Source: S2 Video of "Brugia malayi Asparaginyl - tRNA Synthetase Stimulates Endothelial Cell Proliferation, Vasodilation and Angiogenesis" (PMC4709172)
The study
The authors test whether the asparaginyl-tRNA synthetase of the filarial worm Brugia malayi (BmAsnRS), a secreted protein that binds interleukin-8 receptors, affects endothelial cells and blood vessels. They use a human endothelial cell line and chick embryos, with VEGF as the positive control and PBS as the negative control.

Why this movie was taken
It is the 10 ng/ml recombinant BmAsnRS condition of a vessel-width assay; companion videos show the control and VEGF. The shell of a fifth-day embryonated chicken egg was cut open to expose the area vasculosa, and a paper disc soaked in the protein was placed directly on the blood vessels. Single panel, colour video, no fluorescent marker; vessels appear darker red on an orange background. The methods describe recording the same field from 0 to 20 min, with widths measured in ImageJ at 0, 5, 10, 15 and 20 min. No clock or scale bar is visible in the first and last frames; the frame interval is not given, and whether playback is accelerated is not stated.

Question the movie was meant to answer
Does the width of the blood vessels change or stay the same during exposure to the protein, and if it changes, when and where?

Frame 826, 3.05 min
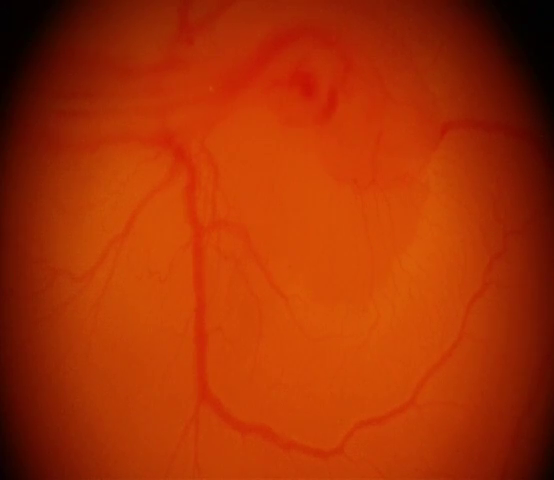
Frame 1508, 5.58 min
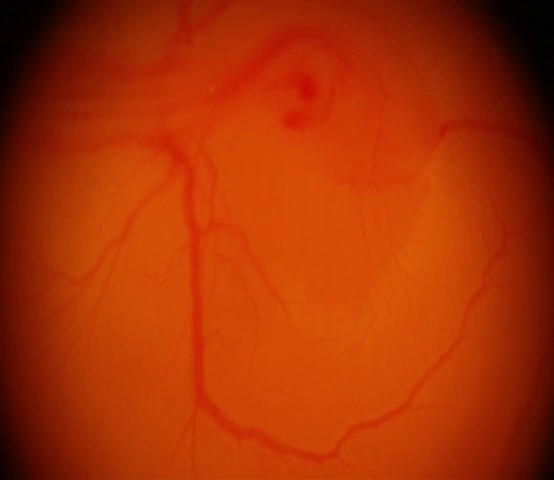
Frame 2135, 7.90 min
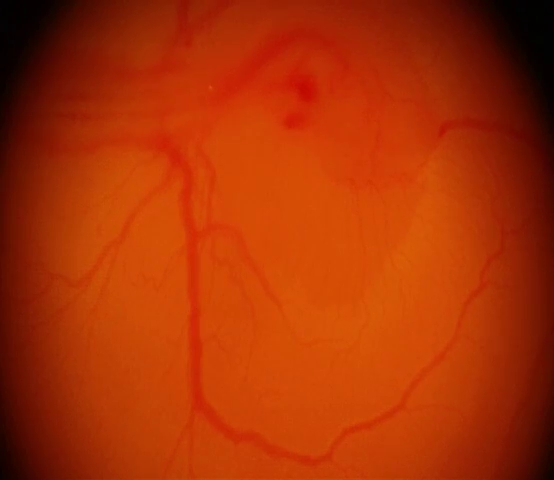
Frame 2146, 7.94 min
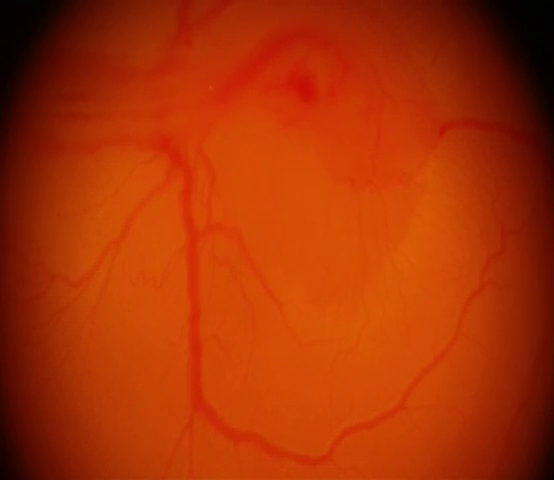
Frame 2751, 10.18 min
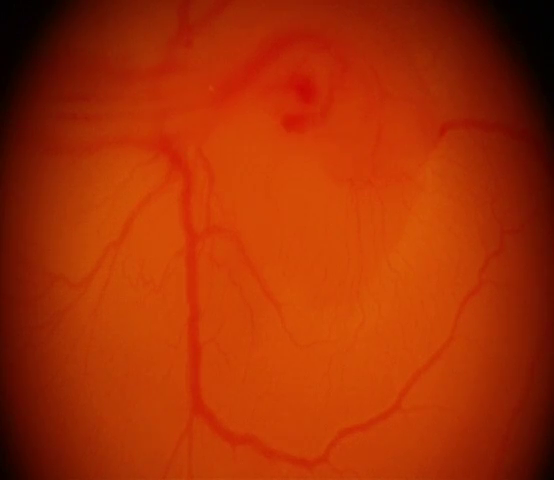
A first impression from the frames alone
Blood column darkens in the trunk without widening, and widens only beyond the bend. My measurements: trunk signal rises about 17-23% with width within about 2% late on; the next stretch rises 35-40% and widens about 10%. Partial wall relaxation is one explanation. Others are less discussed: (1) haemoconcentration, from drying in the opened egg or plasma leak through a more permeable endothelium, would darken blood without widening; (2) a flattened vessel becoming rounder would deepen the blood column; (3) thinning of overlying fluid would raise contrast. Known: VEGF raises vascular permeability within minutes. Inference: dye-free absorbance could be reporting plasma loss as well as dilation, which a width-only assay cannot see.

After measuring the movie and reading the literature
Vessels darken unevenly; focus and stretching mix in
In one chick egg treated with the worm protein, the main vessel becomes about 20% darker but no wider, yet the darkening varies along that same vessel and is missing from another vessel of the same circulation, so it is poor evidence that the blood became concentrated.

Not testable here: vessel cross-section, haematocrit, leakage and replication. The cause therefore stays open, and nothing can be credited to the protein from one egg.

What is seen is largely as the reader wrote. The main vessel's green absorbance rises 20-25% with width within about 2%, and the stretch beyond the bend rises 37% and widens 13-15%. A deliberate 10% stretch reads 10.6%, so absent widening is not insensitivity. Cut into short pieces, 16 of 31 darken by more than 10% without widening, 8 darken and widen, 7 do neither; these include 7 of 8 trunk pieces and 5 of 5 pieces beyond the bend respectively. The distal vessel behaves like the trunk (4 of 4), which narrows the reader's spatial contrast to one stretch.

Concentrated blood is a poor explanation. Circulating blood should darken every vessel equally. Instead integrated absorbance gains 8-12% in the upper main trunk, 30-35% near the bend, up to 79% just beyond it, and nothing in the right-edge vessel; two of three pieces of the embryonic arc are flat. The trunk also leads the downstream stretches by 600-1000 frames. A common few percent remains possible.

Geometry enters too. The widened stretch shortens 12% in projection while the distal vessel lengthens 11%. A blur fit has the trunk sharpening and the next stretch blurring, but thin neighbouring vessels contradict both trends and the fit fails on three other vessels, so focus is a plausible, not established, contributor. Refocusing cannot raise integrated absorbance, and a non-vascular edge keeps its contrast. I favour local filling or rounding around the bend. Clearing of a fluid patch there is the chief rival and fits the smooth spatial pattern.

Controls show weaker forms: one of four PBS vessels darkens 12% at nearly constant width before glare enters, and one of five VEGF vessels darkens 15% with none. PBS glare alone can make a vessel seem 19% wider.

The paper plots only width, reaching about 122%, and its text on this assay does not discuss darkness. Fig 7A uses this trunk; its later bar sits lower and more obliquely. A fixed grey threshold adds 3-9% to late trunk width, so darkening could pass as dilation, although the authors' procedure is unknown. The nearest opened work, PMC8828816, already shows absorbance following vessel filling; PMC3315578 shows how leakage should be tested. What remains new is one uneven, confounded example.

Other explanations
1. SYSTEMIC HAEMOCONCENTRATION (drying or leak) as main cause: about 5%. For: darkening at constant width in 16 of 31 pieces. Against: recirculating blood (established knowledge) should darken every piece by one fraction, together. Integrated gain runs from +8 to +35% along one trunk, up to +79% in B, -2% in both right-edge pieces, and 2 of 3 arc pieces are flat; onset is unequal. Heart OD rises +6 to +13% but pulsates too much to decide. A common part of a few percent is not excluded.

2. FLATTENED VESSEL ROUNDING UP: included in the best explanation, not separable. For: 7 of 8 trunk and 4 of 4 D pieces deepen without widening. Against: no cross-section; after the blur fit the trunk widens 2-5% and D 6%.

3. OPTICAL ONLY (patchy thinning of fluid, focus, stray light): about 30%. For: spatially smooth gain around the bend; texture contrast near the trunk rises 27-37% in the 1-10 px bands; PBS glare alone gives -38% amplitude and +19% apparent width. Against: integral rises; amnion edge flat, though it may lie at another depth or outside the patch.

4. ORDINARY DILATION HIDDEN BY SHARPENING in the trunk: about 10%. For: diameter +2-5% after the fit. Against: a hidden 10% would need more sharpening than thin vessels show, and these disagree.

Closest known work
Nearest opened: PMC8828816: ultrasound-tracked vein area raises near-infrared haemoglobin indexes; same principle that absorbance follows vessel filling, but human, near-infrared, venous occlusion.
PMC4709172 (source, opened): same egg, width only.
PMC3315578 (opened passages): dextran leakage in day-15 chick membrane, detectable within 30 min of VEGF, none in PBS over 3 h; the direct leak test, but at high dose, with dye, at another age.
PMC2866318 (opened passages): 4-day chick vascular bed; no darkness-versus-width measurement in the passages returned.
PMC6208380, PMC4690418: abstracts only, not opened; measured haemoconcentration after venom, and green-channel retinal calibre reliability.
Left as new: only the description of an uneven darkness/width split in one yolk-sac bed. I found no paper reporting it in 8 searches.

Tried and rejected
- Pedestal/stray light in main movie: corners stable, subtraction of 4-8 levels harmless.
- Global contrast gain: amnion edge flat.
- Bright speck as fixed reference: loses contrast late in a fixed window while tissue drifts; against a simple sharpening story, but not usable.
- Heart OD: too pulsatile. Red channel: only 0.02 OD.
- Cylinder fit for side, left and arc: unstable.
- First fork landmark lost lock (0.36), replaced (0.73).
- One left piece reads -12% amplitude, +15% width against +20% in its neighbours: probable tracking or focus failure, kept in the count.
- PBS after about frame 2600: glare, invalid as late control; PBS comparison therefore uses 28-42% of the movie.
- Spliced or repeated frames: none identical among kept frames.

